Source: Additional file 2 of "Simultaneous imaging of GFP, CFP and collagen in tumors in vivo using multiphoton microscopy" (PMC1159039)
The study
The authors develop a multiphoton method to image two genetically encoded fluorescent proteins and collagen together in living tumors. They inject mixed MTLn3 rat mammary carcinoma cells, high metastatic ones expressing CFP and low metastatic ones expressing GFP, into the mammary fat pad of SCID mice, and image the exposed tumor under anaesthesia 3 to 4.5 weeks later.

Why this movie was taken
To view the shape of a single cell against cells of the other color at high magnification (60× water objective, 0.9 NA, 880 nm excitation). Single panel. The CFP cell is shown in white (pinkish in this file) and GFP cells in green. Collagen second harmonic signal is purple in other panels of the figure; whether the purple tint here is collagen is not stated. Time-lapses in the study ran over 30 min; the frame interval of this movie is not stated (30 frames). No scale bar or clock is printed.

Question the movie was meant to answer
Can the outline and edge of one CFP cell be resolved among GFP cells in a living tumor, and does its shape change over time?

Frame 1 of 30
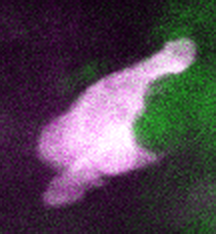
A single metastatic mammary carcinoma cell sits within a living tumor, with CFP filling its body, while its low-metastatic neighbours carry GFP. Host cells, such as macrophages and vessel lining, carry no label, so the dim space around the cell may hold them, matrix or tumor cells out of focus. From other work, crawling cells push out protrusions by polymerizing actin at the leading edge, and cultured MTLn3 cells polarize within minutes of EGF (PMC3850953). In mammary tumors, disseminating carcinoma cells have been filmed moving fast along aligned collagen fibers (PMC8234170). The movie tests whether this cell's edge can be followed against its neighbours and whether its shape changes.

The cell is already irregular and polarized rather than rounded or packed like an epithelial cell. It extends a long, blunt-ended process along the GFP-expressing tissue and a short, tapered one beneath it, and between them its border curves inward around the GFP signal, as if molded to a neighbour. A dimmer, tapering lobe at the opposite end could be a thinner part, a tail or an overlapping second CFP cell. CFP in the body is bright enough to saturate the display, so organelles there may be hidden. One frame cannot show which processes are advancing or retracting.

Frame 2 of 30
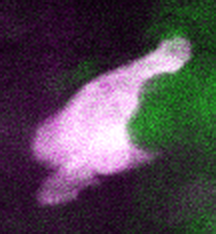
The CFP cell holds its shape over this interval, and the tumor tissue carries it along as a unit. The cell body, both processes, the dimmer lobe and the bordering GFP tissue all shift sideways by about the same amount, some 3% of the cell's length, so this is not crawling. A migrating cell would change position against its neighbours, yet the concave border still follows the GFP signal closely. Breathing, pulse or slow settling of the exposed tumor probably causes the shift, and protrusion or retraction has to be judged against the GFP border.

By that measure, neither the blunt process nor the tapered one has clearly lengthened or shortened. A CFP-poor zone near the cell's outer edge, about an eighth dimmer than the cytoplasm just inside it, is present before and after the shift. It could be thinner cytoplasm or an organelle that excludes soluble CFP.

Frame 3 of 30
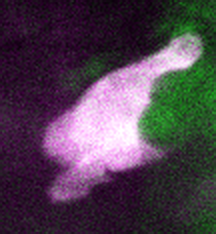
The tumor tissue swings back the other way and carries the CFP cell with it, about 6% of the cell's length and twice as far as the last shift. Body, both processes, the dimmer lobe, the concave GFP border and the GFP patch beyond the outer edge all make the reversal together. A reversal fits breathing or pulse better than one-way settling: anesthetized mice breathe about once a second and their hearts beat several times a second (PMC6037484), so sparse sampling would look like jumps back and forth. Measured against the GFP border, neither process has advanced or retracted, so no net crawling is visible.

The CFP-poor zone near the outer edge keeps its contrast and travels with the cell, so it belongs to the cell rather than to noise, though thin cytoplasm and an organelle remain equally possible. The blunt process keeps a dimmer center inside a brighter rim at its swollen end, possibly a thin region. The lobe still does not show whether it is a tail or a second cell.

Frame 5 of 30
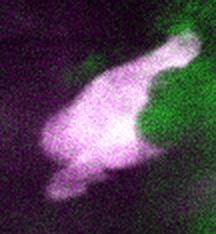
The CFP cell keeps its form and its place against the GFP tissue while the exposed tumor slips back a little, by under 2% of the cell's length. Body, both processes and concave border move together, so there is still no sign of crawling, and the small, changeable shift again looks like physiological motion rather than steady drift.

The swollen end of the blunt process dims briefly and recovers, keeping its width throughout. A short dip like this fits a passing change of depth or noise better than actin-driven remodeling, which should move the edge. The dimmer lobe keeps both its brightness and its tapered outline. The tip has not extended past its neighbours.

The dim pocket in the crook beneath the blunt process persists between CFP cytoplasm and GFP signal. It could be matrix, an unlabelled host cell or a thin, out-of-focus part of either tumor cell.

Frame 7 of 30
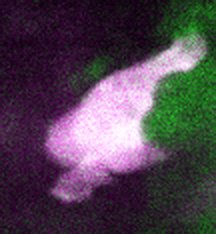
The CFP cell still holds its ground among its neighbours while the tumor carries it forward again by about 3% of its length. A small GFP patch beyond its outer edge shifts with the body, giving a second reference that argues against crawling. The motion is uneven and turns on one axis within the interval, as breathing or pulse sampled at intervals would.

The far corner of the dimmer lobe begins to lose CFP, and the swollen end of the blunt process dims by about an eighth while its outline holds. Its dim center carries GFP signal, suggesting that thin CFP cytoplasm overlaps a GFP cell in depth. Thinning at both ends of the cell without edge movement fits a slightly different optical slice.

Below the crook, the edge facing the GFP tissue bows out by about 1% of the cell's length and the tapered process looks a little stubbier; both are close to noise. A faint CFP-poor patch lies just inside this edge, at the same place in the cell as in earlier frames. It could be a vacuole, a nucleolus or thin cytoplasm.

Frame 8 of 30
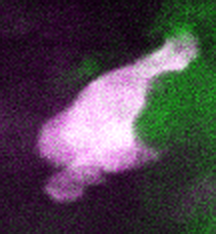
The tumor swings back by about 4% of the cell's length, opposite to its last movement, and the CFP cell stays anchored among its neighbours. The body, both processes, the concave GFP border and the separate GFP patch beyond the outer edge all move by nearly the same amount, so again there is no crawling.

The far corner of the dimmer lobe loses more CFP, so its pointed end now looks rounded. Tail retraction could do this, but the lobe's middle keeps its brightness and the rest of the cell has not shifted toward or away from it, so a depth shift is at least as likely. The outward bow below the crook is slightly gentler, and the tapered process keeps its length relative to the body. The CFP-poor patch just inside that edge is faint but has not moved within the cell.

The blunt process stays extended, with mixed CFP and GFP signal at its tip, which fits thin cytoplasm overlapping a neighbour in depth. Its overall shape is probably held by cortical actin, adhesion and confinement by surrounding tissue, though none of these is labelled here.

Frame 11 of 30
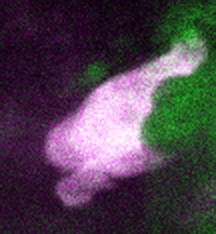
The dimmer lobe changes most here: its far corner loses nearly all its CFP, and its end goes from rounded to blunt while the cell keeps its place among its neighbours. The lobe's middle stays as bright as before, so this is a change of outline rather than general fading. A retracting tail would look like this. So would a rising or sinking focal plane, which the rest of the cell favors: CFP along its underside dims, the GFP patch beyond its outer edge brightens by about 15%, and a second, faint GFP patch appears farther out.

The CFP-poor patch just inside the GFP-facing edge keeps its position in the cell. An internal compartment that excludes soluble CFP would behave this way, such as a vacuole or a nucleolus, since free CFP usually enters the nucleus. A local thinning of the cell remains possible.

The tumor carries everything obliquely forward, most of it in the last step, and body, blunt process and GFP border move as one. The tapered process has not lengthened beyond noise.

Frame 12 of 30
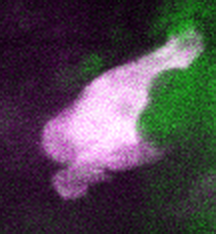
The tumor swings back obliquely by about 4 to 5% of the cell's length, and the CFP cell goes with it, unchanged in shape. Body, both processes, concave GFP border and the GFP patch beyond the outer edge move almost together, so there is still no crawling, and the reversal again points to breathing or pulse rather than drift.

The tapered process keeps its reach within noise, so no actin-driven extension is under way there. The dimmer lobe keeps its brightness and its shortened, blunt end, so the loss of its far corner was not a single-frame fluctuation. Its persistence does not show whether the lobe retracted or the focal plane moved, nor whether it belongs to this cell.

The CFP-poor patch near the GFP-facing edge travels with the cytoplasm again at undiminished contrast. This keeps an internal compartment plausible without distinguishing a vacuole from a nucleolus or a local thinning.

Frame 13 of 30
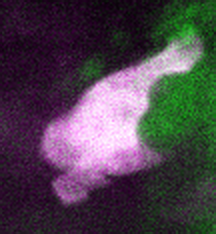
The CFP cell keeps its place in the tissue while the tumor retraces part of its last swing, by about 2 to 3% of the cell's length and along one axis only. The body, blunt process, concave GFP border and separate GFP patch move together by similar amounts, so there is no crawling, and the back-and-forth fits breathing or pulse.

The blunt process neither lengthens nor thins at its neck. Its end still mixes CFP and GFP signal, with CFP strongest along the crook-facing edge, consistent with thin cytoplasm overlapping a neighbour in depth. The dimmer lobe ends squarely rather than tapering, with the same brightness as before, so its shortened outline is holding.

The CFP-poor patch stays at the same place behind the GFP-facing edge with unchanged contrast. A feature that keeps its position through several reversals belongs to the cell, though this does not say whether it is an organelle or thin cytoplasm.

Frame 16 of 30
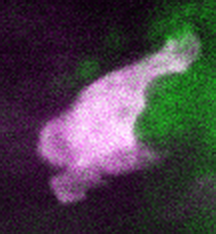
The cell keeps its form and contacts, but CFP falls unevenly through it. The blunt tip loses almost a fifth of its signal, the underside and neck about an eighth, and the dimmer lobe and rear bulge only about a twentieth, while the adjoining GFP tissue does not dim. Most of the loss comes in one step. Uniform photobleaching should take a similar share everywhere, so a depth shift probably contributes most; loss of the protein itself is unlikely.

The rear bulge now shows a dim zone between its brighter rim and the body, where CFP had previously risen smoothly inward. It is probably thinner cytoplasm coming into the plane, though an overlapping CFP cell is not excluded. The CFP-poor patch stands out more beside the concave border, at its usual place. The body is also less saturated now, so part of that gain may be display rather than biology.

The tumor shifts forward and then back past where it began, and body, both processes, GFP border and GFP patch make the turn together, again as breathing or pulse would move them. Neither process gains or loses length beyond the noise.

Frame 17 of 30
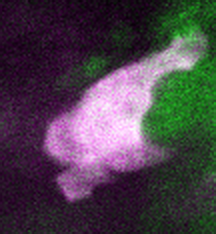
The CFP cell keeps its shape and contacts while the tumor swings back obliquely in one clear step, about 4% of the cell's length. The rear bulge, body, both processes, concave GFP border and separate GFP patch all travel about equally far, and the span from rear bulge to blunt tip is unchanged. The cell is therefore neither crawling nor stretching measurably.

The CFP-poor patch keeps its place behind the GFP-facing edge through this step. That favors a real feature of the cell over noise, though an organelle and a local thinning remain equally possible.

The rear bulge's dim zone persists inside its brighter rim, so it too is a real feature in this plane. The dimmer lobe keeps its square, shortened end, which is a stable outline by now and not evidence of ongoing remodeling. CFP signal does not fall further, which gives no added support for steady photobleaching.

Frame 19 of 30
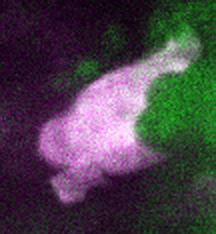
The CFP cell still holds its place among its neighbours while the tumor swings back in one large step and a second small one. Body, blunt tip, rear bulge, concave GFP border and separate GFP patch move nearly together, so there is no sign of crawling. The tapered process keeps its reach and brightness relative to the body.

The dimmer lobe keeps its angular, flat-ended outline throughout the interval. A thin part held taut by adhesions or fitted against unlabelled tissue could look this way, as could an overlapping CFP cell; persistence alone does not show active remodeling.

The blunt process loses a little CFP at its neck, while GFP signal reaches closer to the concave border, partly fills the dim pocket and strengthens in the second patch beyond the outer edge. A depth shift probably explains all of these, though closer pressing by the GFP cell is possible. The CFP-poor patch and the rear bulge's dim zone again travel with the cytoplasm.

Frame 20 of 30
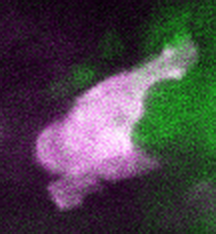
The CFP cell keeps its shape and contacts while the tumor moves by about 4% of the cell's length, mostly along the axis that had been quiet. The rear bulge, blunt process, concave border and separate GFP patch travel together, so the cell is still not crawling. The tapered process keeps its reach and brightness, so it shows neither extension nor retraction.

GFP signal stays close against the concave border, with a narrow mixed fringe in its deepest part. The closeness is therefore more than a single-frame fluctuation, but the fringe fits blur or overlap of the two cells in depth as well as tight contact, and the border is not visibly being pushed inward. The CFP-poor patch stays just behind this edge, separated from it by a band of CFP-filled cytoplasm. That fits an organelle or local thinning inside the cell better than an indentation of its border in this plane. The dimmer lobe also keeps its flat end, consistent with a stable shape.

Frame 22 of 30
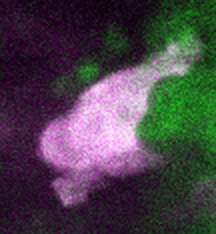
The CFP cell keeps its place among its neighbours while the tumor swings back obliquely, with most of the movement in the first step and only a small shift after that. Rear bulge, blunt tip, concave GFP border and separate GFP patch move by similar amounts, so the cell neither crawls nor stretches measurably, and the uneven pace again fits breathing or pulse.

The CFP-poor patch stays clear, with CFP-filled cytoplasm still separating it from the GFP-facing edge. Its position has been stable, so an internal compartment such as a vacuole or nucleolus remains plausible. Its slightly broader look is less trustworthy as growth, because the GFP patch outside the cell becomes brighter and more compact at the same time, which suggests a small depth shift.

The same shift could explain the blunt process losing about an eighth of its CFP at the neck, the fainter blunt and tapered tips, and the crisper corners of the dimmer lobe, without any active protrusion or retraction.

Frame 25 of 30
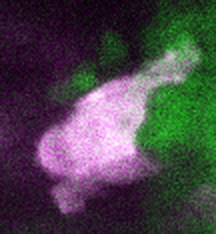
The CFP cell stays lodged among its neighbours while the tumor jerks sideways, returns, then slides in one larger step along the other axis. Rear bulge, blunt process, tapered process, concave GFP border and outer GFP patch follow the movement together, so the cell still does not crawl. Such an uneven rhythm fits breathing or pulse. The span from rear bulge to blunt tip does not change beyond noise, so there is no sign of contraction.

The neck of the blunt process keeps losing CFP while its end regains some, so the knob-like end now stands off from the body across a dimmer neck filled partly by GFP signal. On the outer edge, a strip of cytoplasm beside the GFP patch becomes brighter than the cytoplasm deeper in, and the edge there sits about 1% of the cell's length farther out. Local protrusion could do this, but so could a new optical slice through a sloping surface.

The CFP-poor patch keeps its place behind the GFP-facing edge, a little fainter. The rear bulge's dim zone persists inside its brighter rim. It could be thinner cytoplasm, a compartment partly excluding CFP, or the gap beside an overlapping cell.

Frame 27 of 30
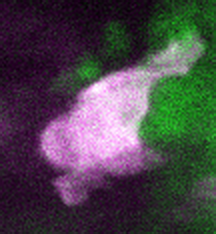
The CFP cell stays put among its neighbours while the tumor carries it back obliquely, with a small step and then a larger one. Rear bulge, blunt process, dimmer lobe, concave GFP border and outer GFP patch move by the same amounts in both steps, so there is again no crawling and no stretching.

On the outer edge, the body meets the rear bulge at a sharper shoulder in both steps, beside the CFP-bright strip under the membrane that was already there. The edge at this shoulder moves outward slightly toward the GFP patch, while the patch itself brightens. Local cortical tension or protrusion could sharpen it, but so could a depth shift that brings both into better focus, and the cell gains no length.

The CFP-poor patch and the rear bulge's dim zone both travel with the cell, supporting real structure inside or overlapping it. The dimmer lobe keeps its shortened, blunt end.

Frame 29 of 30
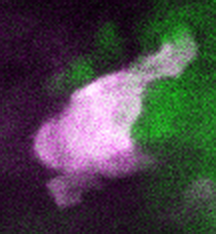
The CFP cell keeps its contacts while the tumor takes one oblique step, then partly reverses along one axis as it continues sideways. Rear bulge, both processes, concave GFP border and outer GFP patch all make this turn together, so breathing or pulse still explains the motion and the cell does not crawl.

The dimmer lobe and the tapered process both fade: the lobe loses about a tenth of its CFP and of its visible area, and the tapered process about a fifth of its CFP, with its visible tip ending slightly nearer the body. Retraction of both at once is possible, but CFP also recovers a little in the blunt process, so the plane probably moves away from the cell's underside and toward that process.

The sharper shoulder between body and rear bulge persists through both steps and is crispest at the end. Local cortical remodeling and a small depth shift remain possible, and the bright strip beneath it does not advance past the GFP patch.

The CFP-poor patch keeps its place but blends into a broader, dimmer zone behind the GFP-facing edge, where thin cytoplasm or overlap with the neighbour is as plausible as an organelle. The rear bulge's dim zone also softens slightly.

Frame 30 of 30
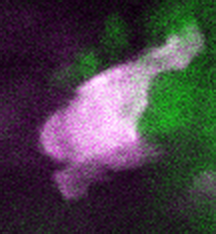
The CFP cell ends the movie still lodged among its neighbours, as the tumor makes one more oblique swing, about 5% of the cell's length and among the largest of the series. Rear bulge, both processes, dimmer lobe, concave GFP border and outer GFP patch move by nearly the same amount, so this is passive transport rather than crawling.

The shoulder between body and rear bulge softens slightly but stays sharper than it was in the first half of the movie. The CFP-poor patch is distinct again behind the GFP-facing edge, which supports real structure there but still does not separate an organelle from thin cytoplasm. The dimmer lobe remains unresolved as a tail or second cell.

Over the whole movie, the cell's border can be followed against GFP tissue, and its polarized form and length are stable to within a few percent. Its outline is not fixed, though. The lobe lost its pointed end and about a third of its visible area, the rear bulge became marked off from the body, and the neck of the blunt process lost over 40% of its CFP. These changes build up gradually while GFP patches beyond the cell brighten, so slow movement through depth probably drives much of this, and slow retraction or remodeling remains possible. Adhesion and confinement probably hold the cell, though neither is labelled.

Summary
A metastatic CFP-expressing carcinoma cell sits in living tumor against low-metastatic GFP tissue. It keeps one polarized form throughout: a blunt process along the neighbour, a tapered one beneath it, and a concave border between. Times are frame numbers because no interval is given.

Cell and GFP tissue jump back and forth together, by up to about 6% of the cell's length per frame, and stay within about 5% of their starting position. There is no steady drift. Breathing or pulse, sampled sparsely, fits this best, and the cell does not crawl against its neighbours.

With that motion removed, slower changes build up gradually. The dimmer lobe loses its pointed end mainly in frames 7–11. The rear bulge becomes marked off by a dim zone around frames 14–15. CFP falls unevenly between frames 14 and 15, and the neck of the blunt process keeps fading to about frame 22. A bright strip and a sharper shoulder form on the outer edge from about frame 22. Meanwhile the first GFP patch beyond the cell about doubles in signal and a second one appears. Changes in so many unrelated structures suggest slow movement through depth. Adhesion, confinement and cortical actin presumably maintain the form, but none is labelled.

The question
The movie answers this partly. The outline is resolved clearly: the concave border and crook can be followed against GFP tissue in frames 1, 7, 16, 22 and 30. The edge is less certain at the blunt tip, where both signals mix, and along the tapered process and dimmer lobe.

The outline in this plane does change: the lobe's visible area falls by about a third and its new end persists. The span from rear bulge to blunt tip grows only about 2%, too little to call protrusion. Polarized MTLn3 cells in culture switch between protruding and retracting about ten times in 30 minutes (PMC3850953); no such alternation is visible here, though the interval is unknown. In the companion 40× movie, cells do change shape and place. A single plane cannot separate this cell's remodeling from a depth shift.

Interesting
The dimmer lobe shortens and squares off between frames 7 and 13 and stays so, while its middle keeps its brightness to about frame 27. It could be a retracting tail, a second CFP cell, or a sloping part of this cell leaving the plane. Confidence in the changed outline is high, and in active retraction low. Z-stacks with a membrane label would identify it; blocking ROCK would test contraction.

A CFP-poor patch stays at one place behind the GFP-facing edge from about frame 3 to frame 30. It stands out more from about frame 15, partly because the body is then less saturated. It could be a vacuole, a nucleolus or thin cytoplasm. Confidence that it is real is high, its identity unknown. Nuclear and lysosomal labels in z-stacks would distinguish these.

The blunt process carries more green-channel signal per CFP than the rest of the cell, and the excess grows from frame 1 to frames 24–30. The lobe and rear bulge keep a nearly constant balance, so spectral bleed-through alone does not explain it. The process probably overlaps a GFP cell in depth, by extending over it or lying against it. The shape match along the concave border is clear; contact is uncertain. Z-stacks and adhesion markers would test this.

